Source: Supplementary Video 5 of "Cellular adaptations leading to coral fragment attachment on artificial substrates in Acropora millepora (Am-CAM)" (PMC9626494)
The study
The authors place living fragments of the reef-building coral Acropora millepora against inert ceramic plugs, or glass slides in some trials, in a closed aquarium. They film the contact area and compare the films with electron and confocal microscopy of fixed samples.

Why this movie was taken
It documents the outside of the coral at the edge of the tissue meeting the substrate, which the authors' labels call the 'lappet' (in the text, 'lappet-like appendage'). A portable light microscope outside the tank took one image every 2 min, for up to 28 days; the stated playback is 15 frames per second. No stain or reporter is described for these films; colours come from the coral, the substrate and the aquarium LED lighting (12 h light, 12 h dark). The first and last frames show different views, so the file probably joins several clips. On-screen text is the authors' interpretation. Which substrate each clip shows, the age of the contact, elapsed time and scale are not given.

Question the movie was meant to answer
How do the coral tissue margin and the adjacent substrate surface look and behave over time, and does anything change in shape, position or texture?

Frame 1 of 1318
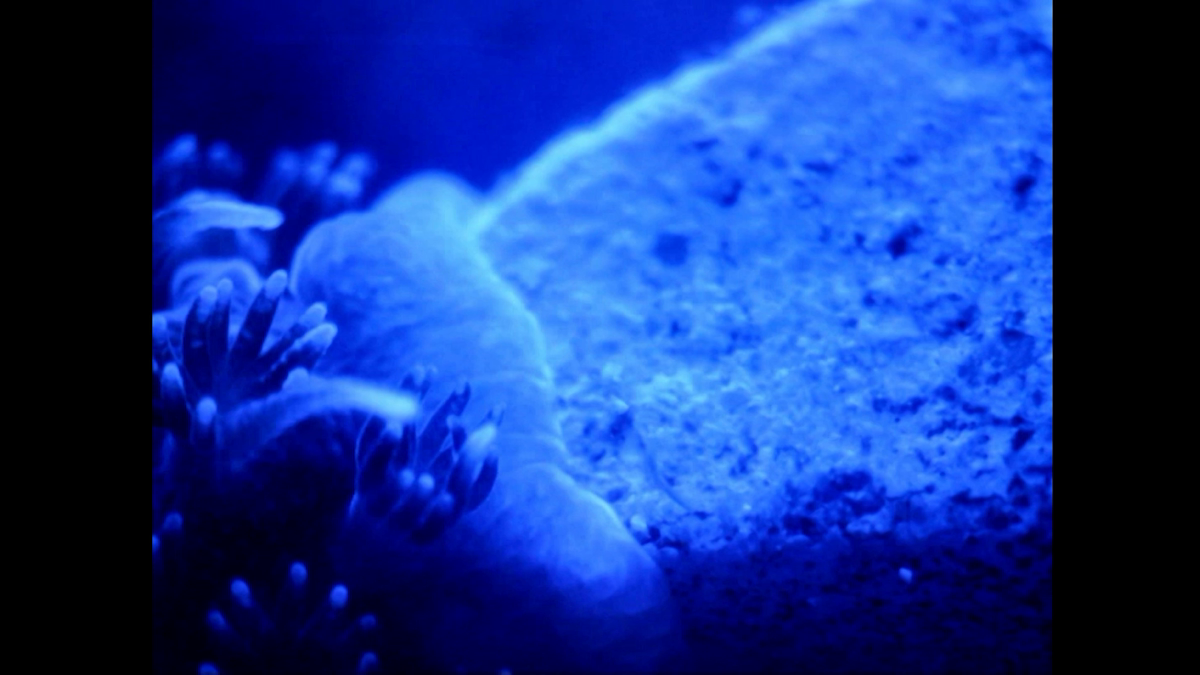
An Acropora millepora colony is a sheet of living tissue over a skeleton it makes itself. Its polyps are joined by a common tissue, the coenosarc, in which an outer epidermis faces the water, an inner gastrodermis houses symbiotic algae and lines shared fluid-filled canals, and a basal cell layer deposits aragonite. A fragment attaches to new ground by spreading this tissue outward and then calcifying beneath it. The experiment asks what the leading margin does at an inert surface: whether it advances, retracts, reshapes, or alters the substrate ahead of it.

At the start, the tissue is alive, expanded and already against the substrate. Several polyps hold their tentacles out, with pale tips that are probably rich in stinging cells, and two polyps extend one much longer tentacle, as is typical of Acropora. Beyond them the margin forms a smooth, rounded, polyp-free lobe with faint lines that may be folds. Its paleness could mean few algae, although lighting contributes. The lobe follows the substrate along a sharp, scalloped border, but attachment beneath it cannot be seen. The ground ahead is grainy and pitted, with no obvious tissue; a thin biofilm or secreted mucus would be hard to exclude. One frame cannot show whether the margin is moving.

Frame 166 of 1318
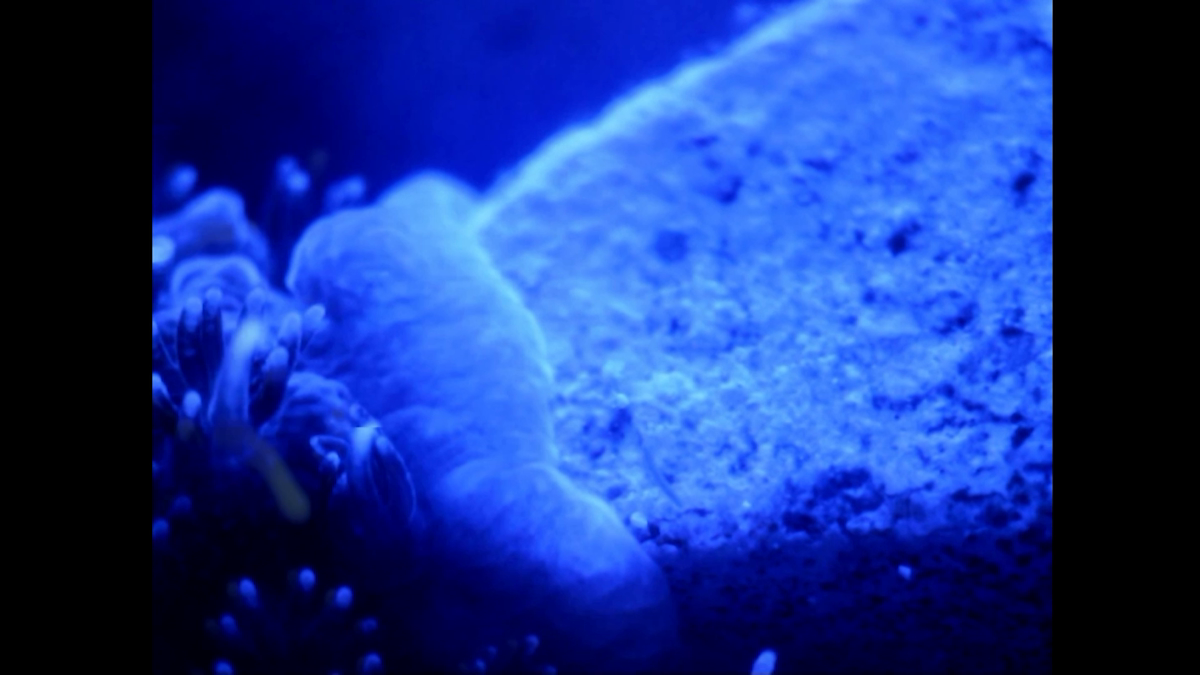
The tissue margin pulses once while the polyps keep sweeping. Under the authors' "Pulse" label, the lobe's middle and lower border swells outward over the nearest grains, by up to about one tentacle's width where it is notched, while the upper border draws in slightly. The bulge lasts only about ten frames (20 min or less if each frame were a new image). The border then pulls back past its starting line and stays there. The pits and grains hold still throughout, so tissue is moving, not the view.

A local bulge followed by an inward step fits shared gastrovascular fluid being pushed along the lobe, then epitheliomuscular cells tightening it; growth could not reverse so fast. Swelling and retraction together leave no net advance.

Just behind, one polyp's long tentacle folds, stretches over its neighbour and lifts again and again. Near the end the polyp nearest the lobe bunches its tentacles and closes, some time after the pulse, so the two are not clearly linked. Faint doubled tentacles suggest blended frames, so elapsed times are uncertain.

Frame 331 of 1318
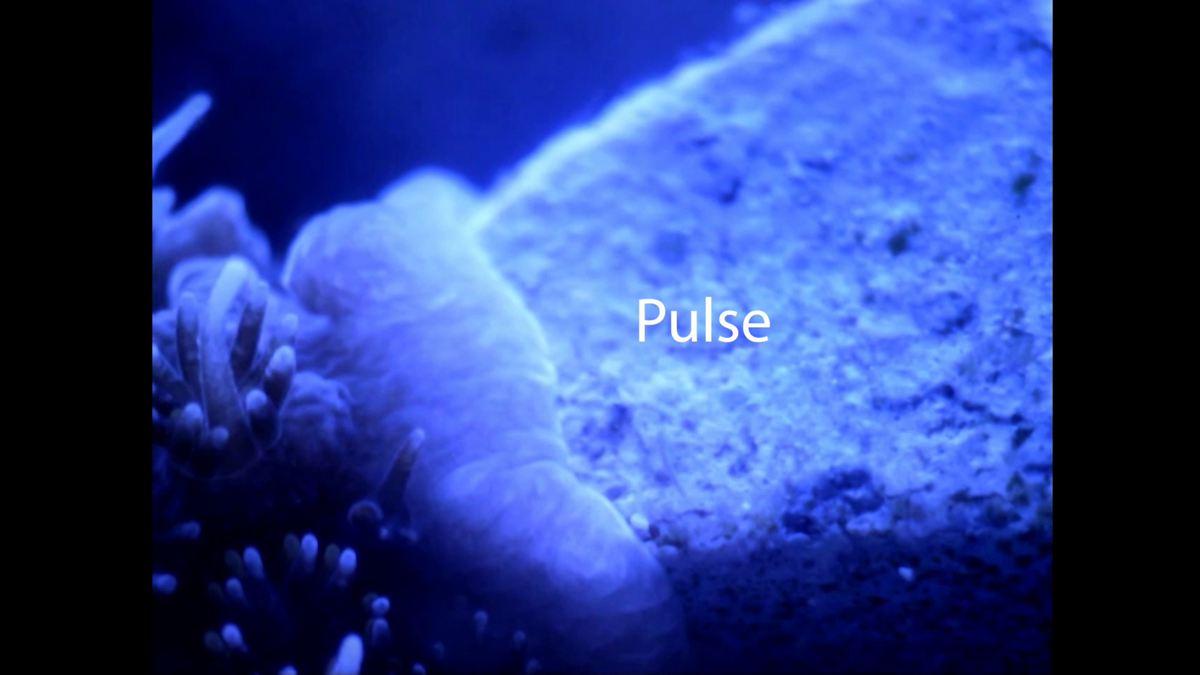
Nearly all the coral in view contracts together soon after the interval starts. The polyps beside the lobe bunch or close, the polyp below them also pulls in its crown, and along its whole length the lobe's border steps inward, all within a few frames. The reaction spreads beyond one polyp, so it fits a signal conducted through the shared tissue, probably by its nerve net, with muscle driving fluid out. What set it off is not visible; it comes before the light begins to whiten.

Recovery is uneven. The lower polyp reopens first and then stays out. The upper one re-extends, draws in again with its long tentacle reduced to a stub, and spreads only late. The polyp nearest the lobe partly reopens, closes, and ends with little more than one raised tentacle.

During the first recovery a small, unlabelled bulge passes up the middle and upper border, after which the lobe creeps slowly outward toward its old contact line. The margin is therefore contractile like the polyps, but gains no lasting ground, and the substrate keeps its pits and grains.

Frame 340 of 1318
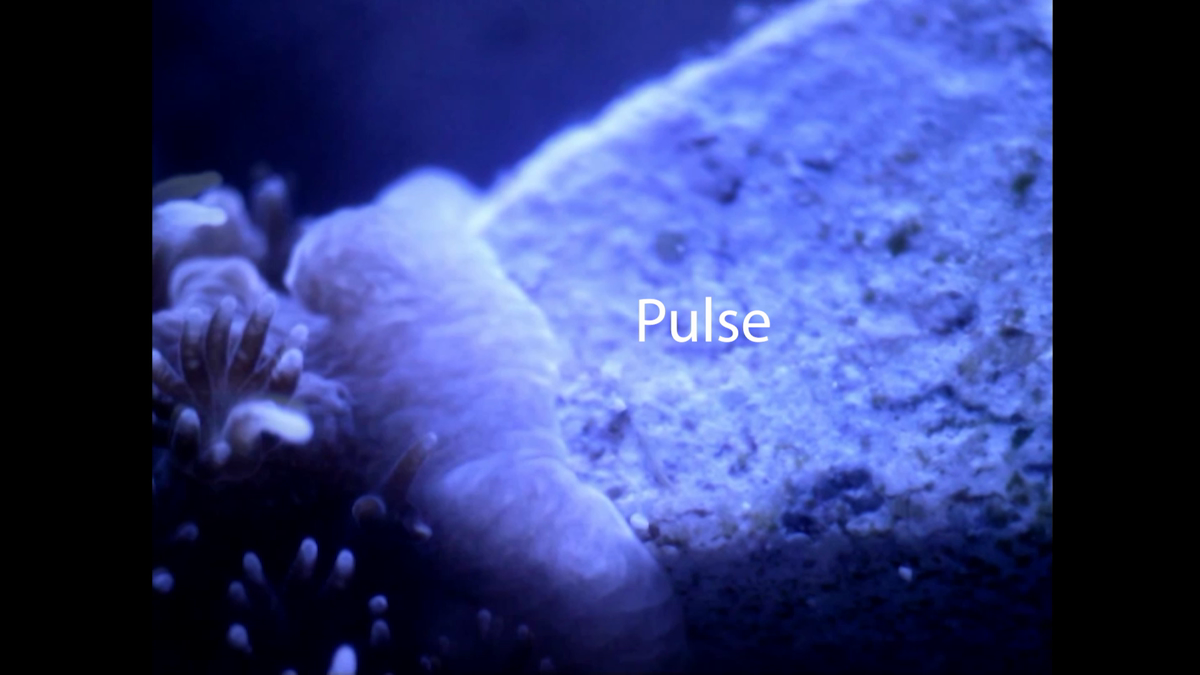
A new pulse begins at the lobe's upper border while the polyps reposition their long tentacles. Within these few frames the upper margin pushes outward by a little less than half a tentacle's width, while the lower border has not yet moved, so the swelling is local rather than inflation of the whole lobe. That suits a packet of gastrovascular fluid, or a band of muscle contraction displacing it, entering one end. It starts just before the step to whiter light, so that step did not trigger it. The pits beside it stay put.

One polyp farther back lowers its long tentacle. The upper polyp beside the lobe has its long tentacle upright at first, then shortens and folds it down with the tip toward the lobe, while its shorter tentacles stay spread. Individual tentacles therefore act separately, unlike the earlier contraction of everything in view. Searching for prey or probing nearby surfaces is possible, but no capture is visible.

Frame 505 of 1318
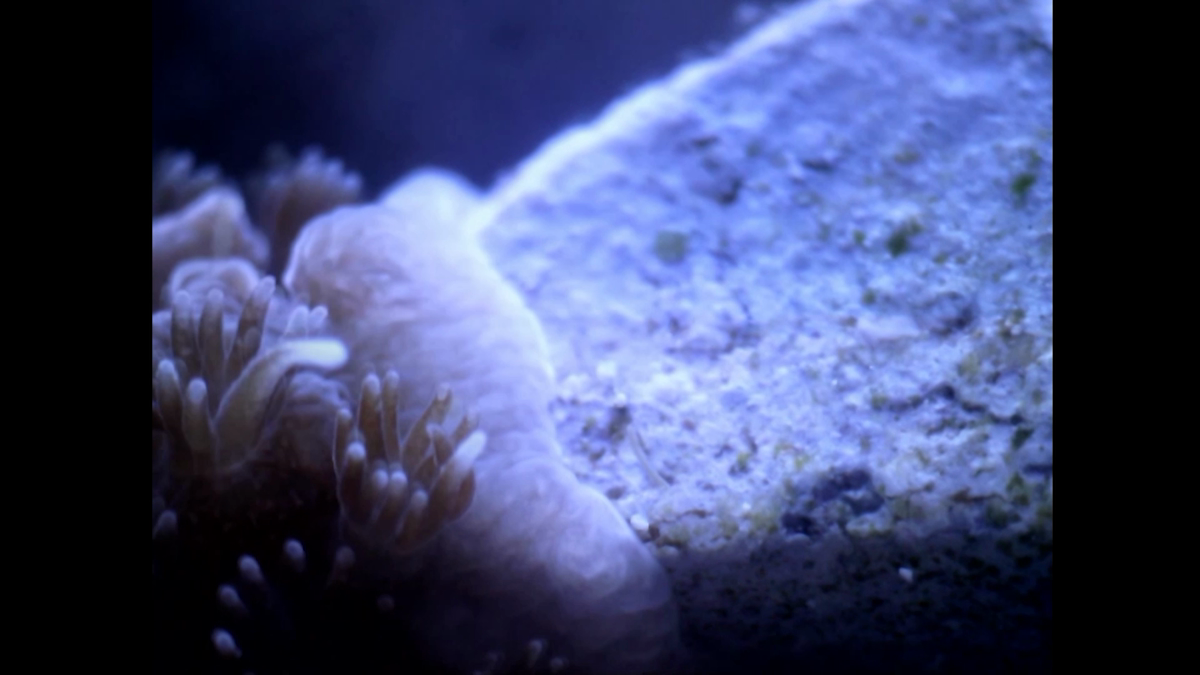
The pulse that began at the lobe's upper border now runs down its margin, and the polyp beside it opens. The bulge passes the middle border and reaches the lower notch about fifteen frames later (half an hour or less), where it spreads over the grains by about one tentacle's width. Behind it the border pulls back past its old line, then creeps outward again over the next hundred frames or so. An orderly travelling bulge fits fluid moved along the lobe by a wave of muscle contraction; the slow recovery fits refilling. No net ground is gained.

The polyp nearest the lobe starts with one raised tentacle, unfolds more as the pulse reaches the lower border, and has a full crown within about forty frames, which then stays out. Opening this fast is refilling, not growth. It comes after most of the whitening, so either light or the passing pulse could have contributed.

The neighbour's long tentacle keeps stretching to that crown and lifting away, without making it close. The ground keeps its pits; its greener patches emerge as the light whitens, so no algal growth can be claimed.

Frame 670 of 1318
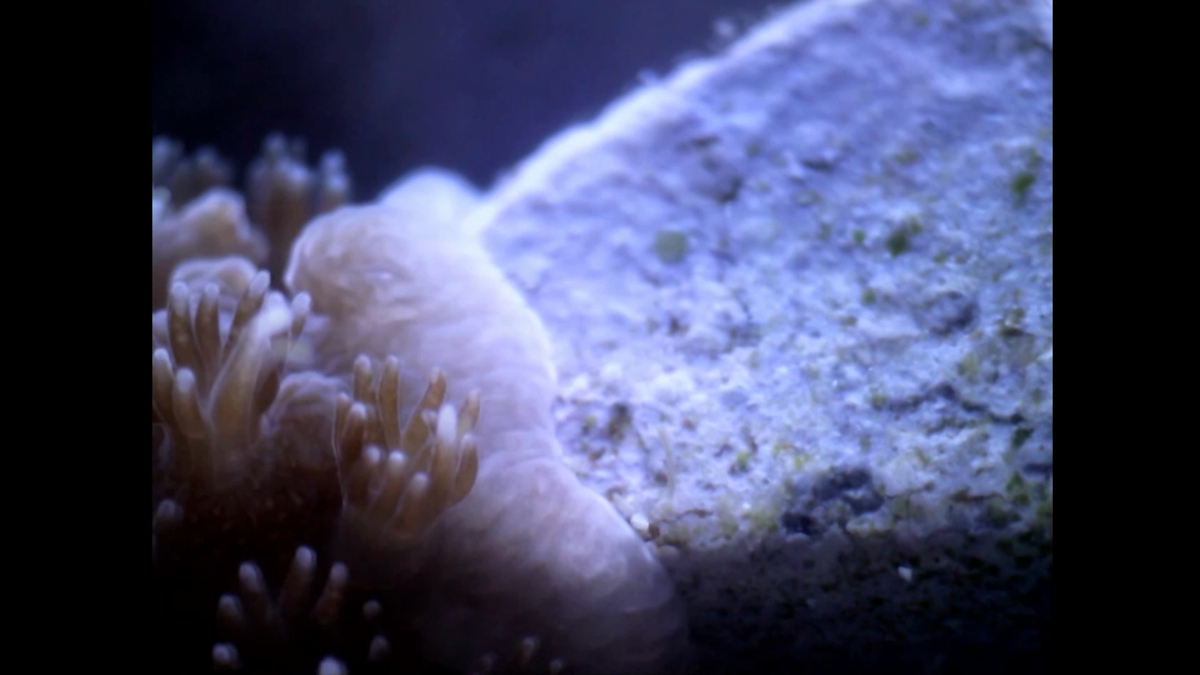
The lobe pulses again, and the wave once more runs from its upper border to its lower one. The upper margin bulges first, the middle follows, and the lower notch swells by about a tentacle's width roughly fifteen frames after the start. The border then draws in past its former line and slowly re-extends for the rest of the interval. The grains beside it stay fixed. Repeating the same order fits a contraction wave pushing gastrovascular fluid through the lobe, and the full return again means no lasting advance.

The polyp beside it stays largely open as the wave passes, so the lobe can contract without the polyps withdrawing. Its neighbour's long tentacle folds down, stretches to the nearby crown and lifts again; that crown draws down slightly during the deepest folds and recovers, so some wider contraction of the polyp may accompany the bend. Repeated sweeping without capture fits searching, though its purpose is unproven.

The substrate's pits and green patches persist without clear spread.

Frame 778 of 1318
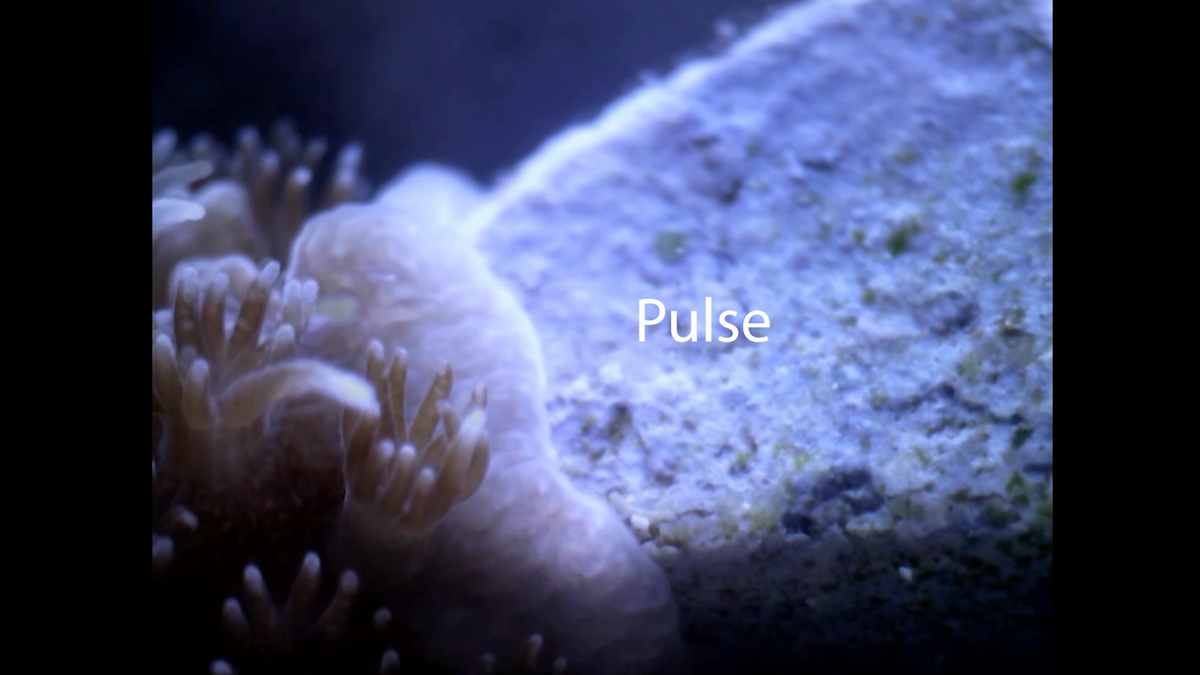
The lobe pulses again, this time in the opposite direction. Near the end, its lower notch swells outward first, the bulge moves up the middle border, and the upper border peaks about fifteen frames later (half an hour or less). Each stretch then pulls back by up to about half a tentacle's width past its old line, uncovering a sliver of ground. The pits and grains stay put, so this is not image drift.

A wave that can start at either end argues against a fixed flow from one source; local contraction passing through the lobe's muscle and squeezing fluid ahead would allow both. Labelled pulses recur about every 180 to 230 frames, so they are repeated but not clockwork. Because each outward bulge is followed by retraction, pulsing here shows no net encrustation. In other corals, growing edges also advance and retreat as if probing (PMC13215181), although over weeks.

The neighbouring polyp's long tentacle folds, lifts over the lobe and stretches to the next crown, with no timing that matches the wave, suggesting separate control. The substrate is unchanged.

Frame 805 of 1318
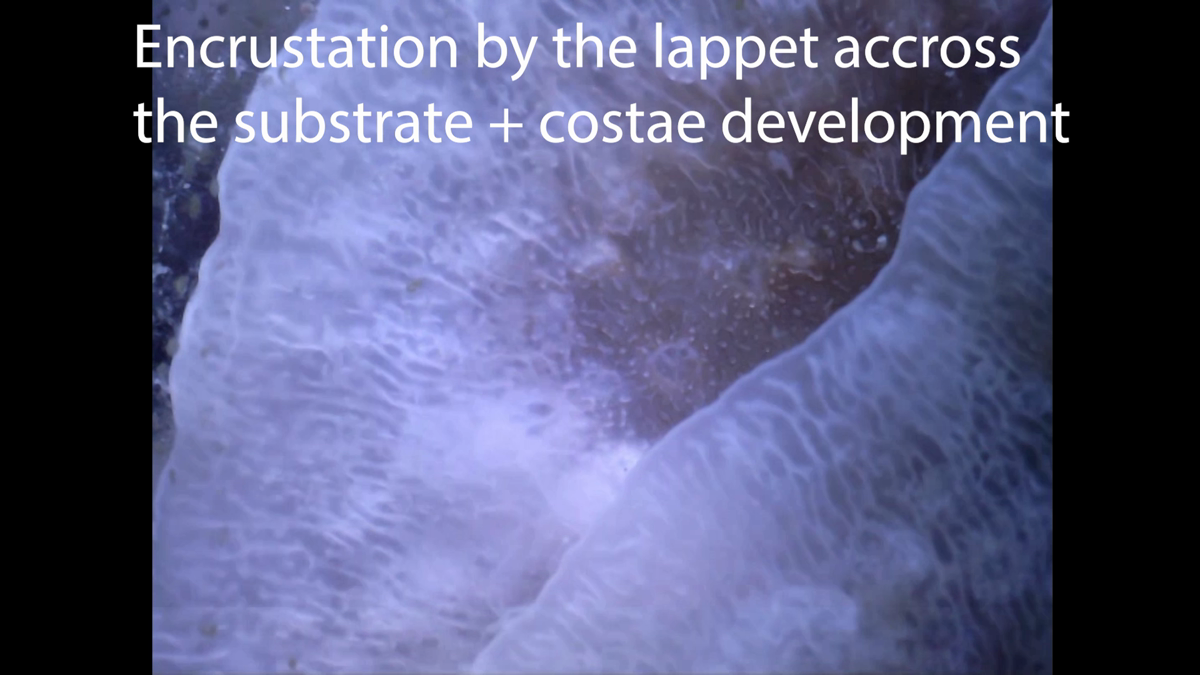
The movie now cuts to another margin, where a broad, polyp-free sheet already covers much of the substrate and a second smooth-edged lobe lies over browner, speckled ground. Both edges move outward. More than half of the lobe's gain comes in one step during the deep blue light, where dark images were probably left out, so much of it was probably made overnight. The view shifts only very slightly, so tissue is moving.

The authors call this encrustation. Advance by tissue spreading and new cells, with skeleton laid beneath, is plausible, but fluid-driven spreading could look alike.

Glassy, rounded bodies line the sheet's outer edge at first and are gone after the blue phase, while smaller ones gather by the lobe in whiter light. They are probably oxygen bubbles that form in the light and disappear in the dark.

Pale ridges run mostly toward the edges, grading into rods and dots over the browner, probably algae-bearing tissue. They may be costae and spines seen through it, though folds remain possible. Whether the lobe overlies the sheet or meets it is unclear.

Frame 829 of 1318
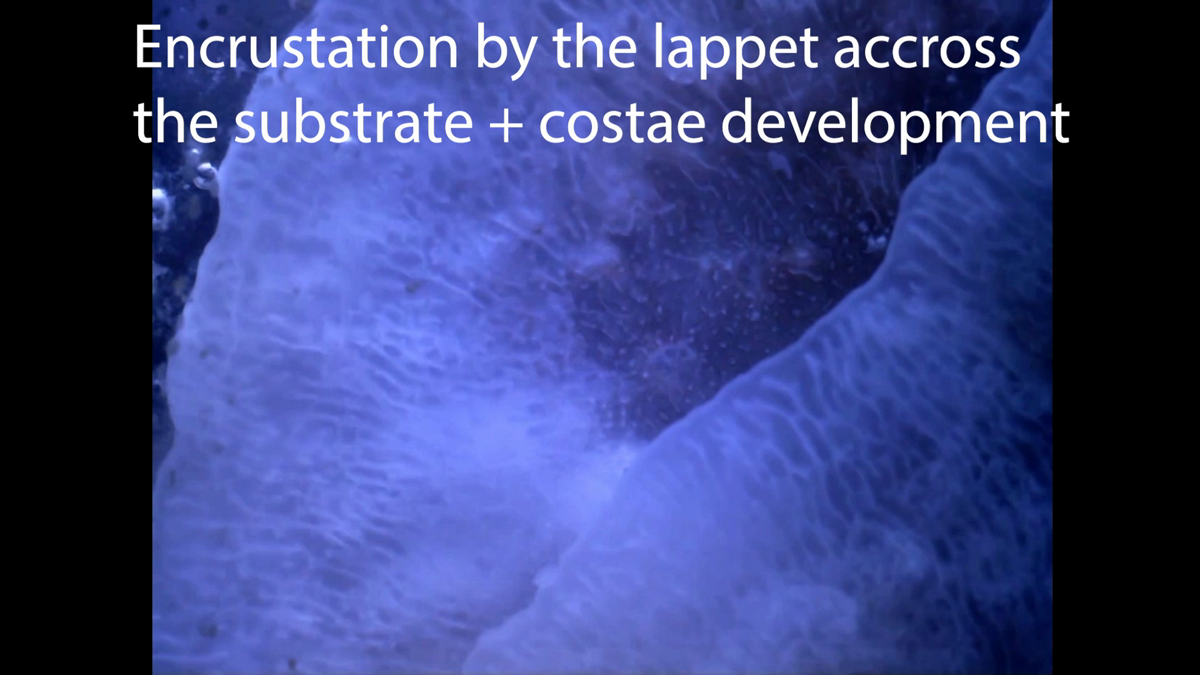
The coral sends a filament out over the ground ahead. Midway through the whiter light a pale, fan-shaped body emerges where the lobe meets the star-like patch, becomes a slender strand standing out from the rim, and within a few frames is gone. Quick extension and withdrawal of a pale strand fits a mesenterial filament, the gut's digestive thread; the authors label similar bodies that way in another film of this study. Mucus alone would be unlikely to pull back so cleanly.

The lit surface is also probably making oxygen faster than it can dissolve. Glassy bodies appear just outside the sheet's margin and swell while the light is whiter, and a smaller one grows on the tissue. They look like gas bubbles, which would fit photosynthesis by algae on the substrate, in the coral, or both.

The inner lobe gains a little ground along its upper edge; the outer sheet barely advances. This slow, smooth gain contrasts with the first lobe's pulses. The ridges and dots keep their pattern, so no new costae can be claimed.

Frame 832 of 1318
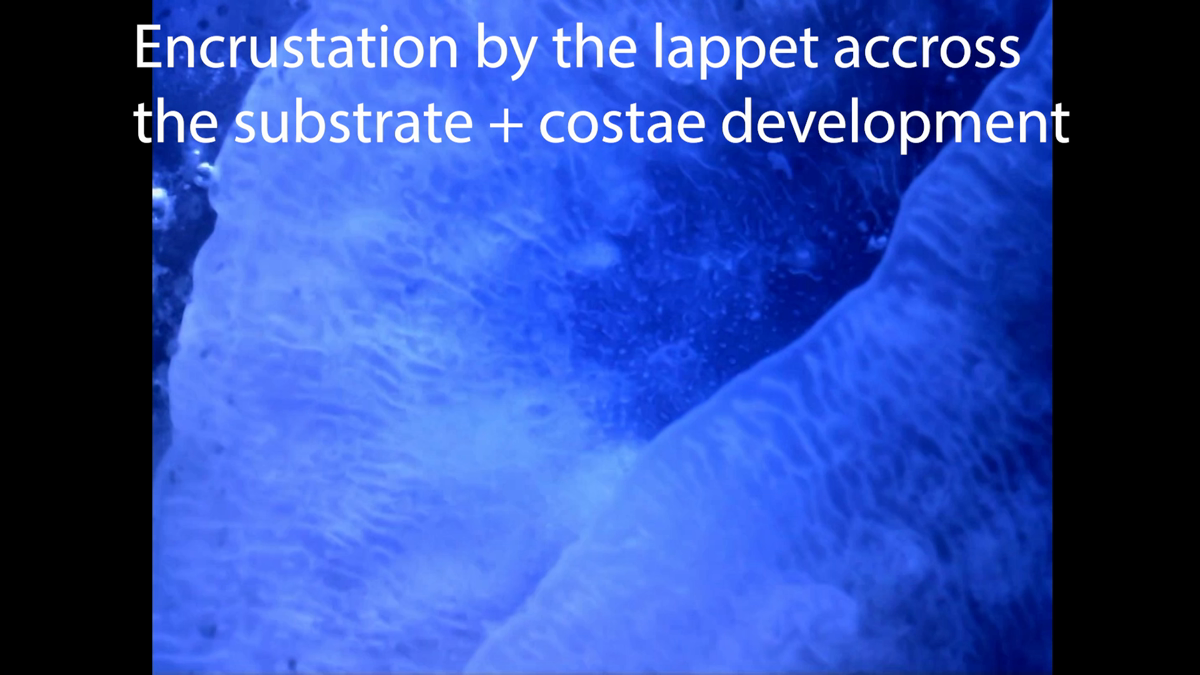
The coral tissue holds its position as the light turns a deeper blue, with neither the outer sheet nor the inner lobe measurably advancing or retracting. The light has completed one round in about forty frames since the cut; if that is the 12 h day with the night left out, these few frames span nearly an hour. The hold therefore means that no lasting contraction follows the dimming, although a brief one could fall between images.

The ridges, rods and dots keep their places, which fits anchored skeleton or stable folds. Costae grow by mineral deposition, probably far too slowly to show here, so this interval cannot test the authors' "costae development". The brighter sheet and bluer algae-bearing patch follow the lighting, so they show neither pigment change nor algal loss.

The probable gas bubbles at the outer margin remain. Symbiotic algae can photosynthesise in blue light, so oxygen production may continue, but persistence alone does not show it.

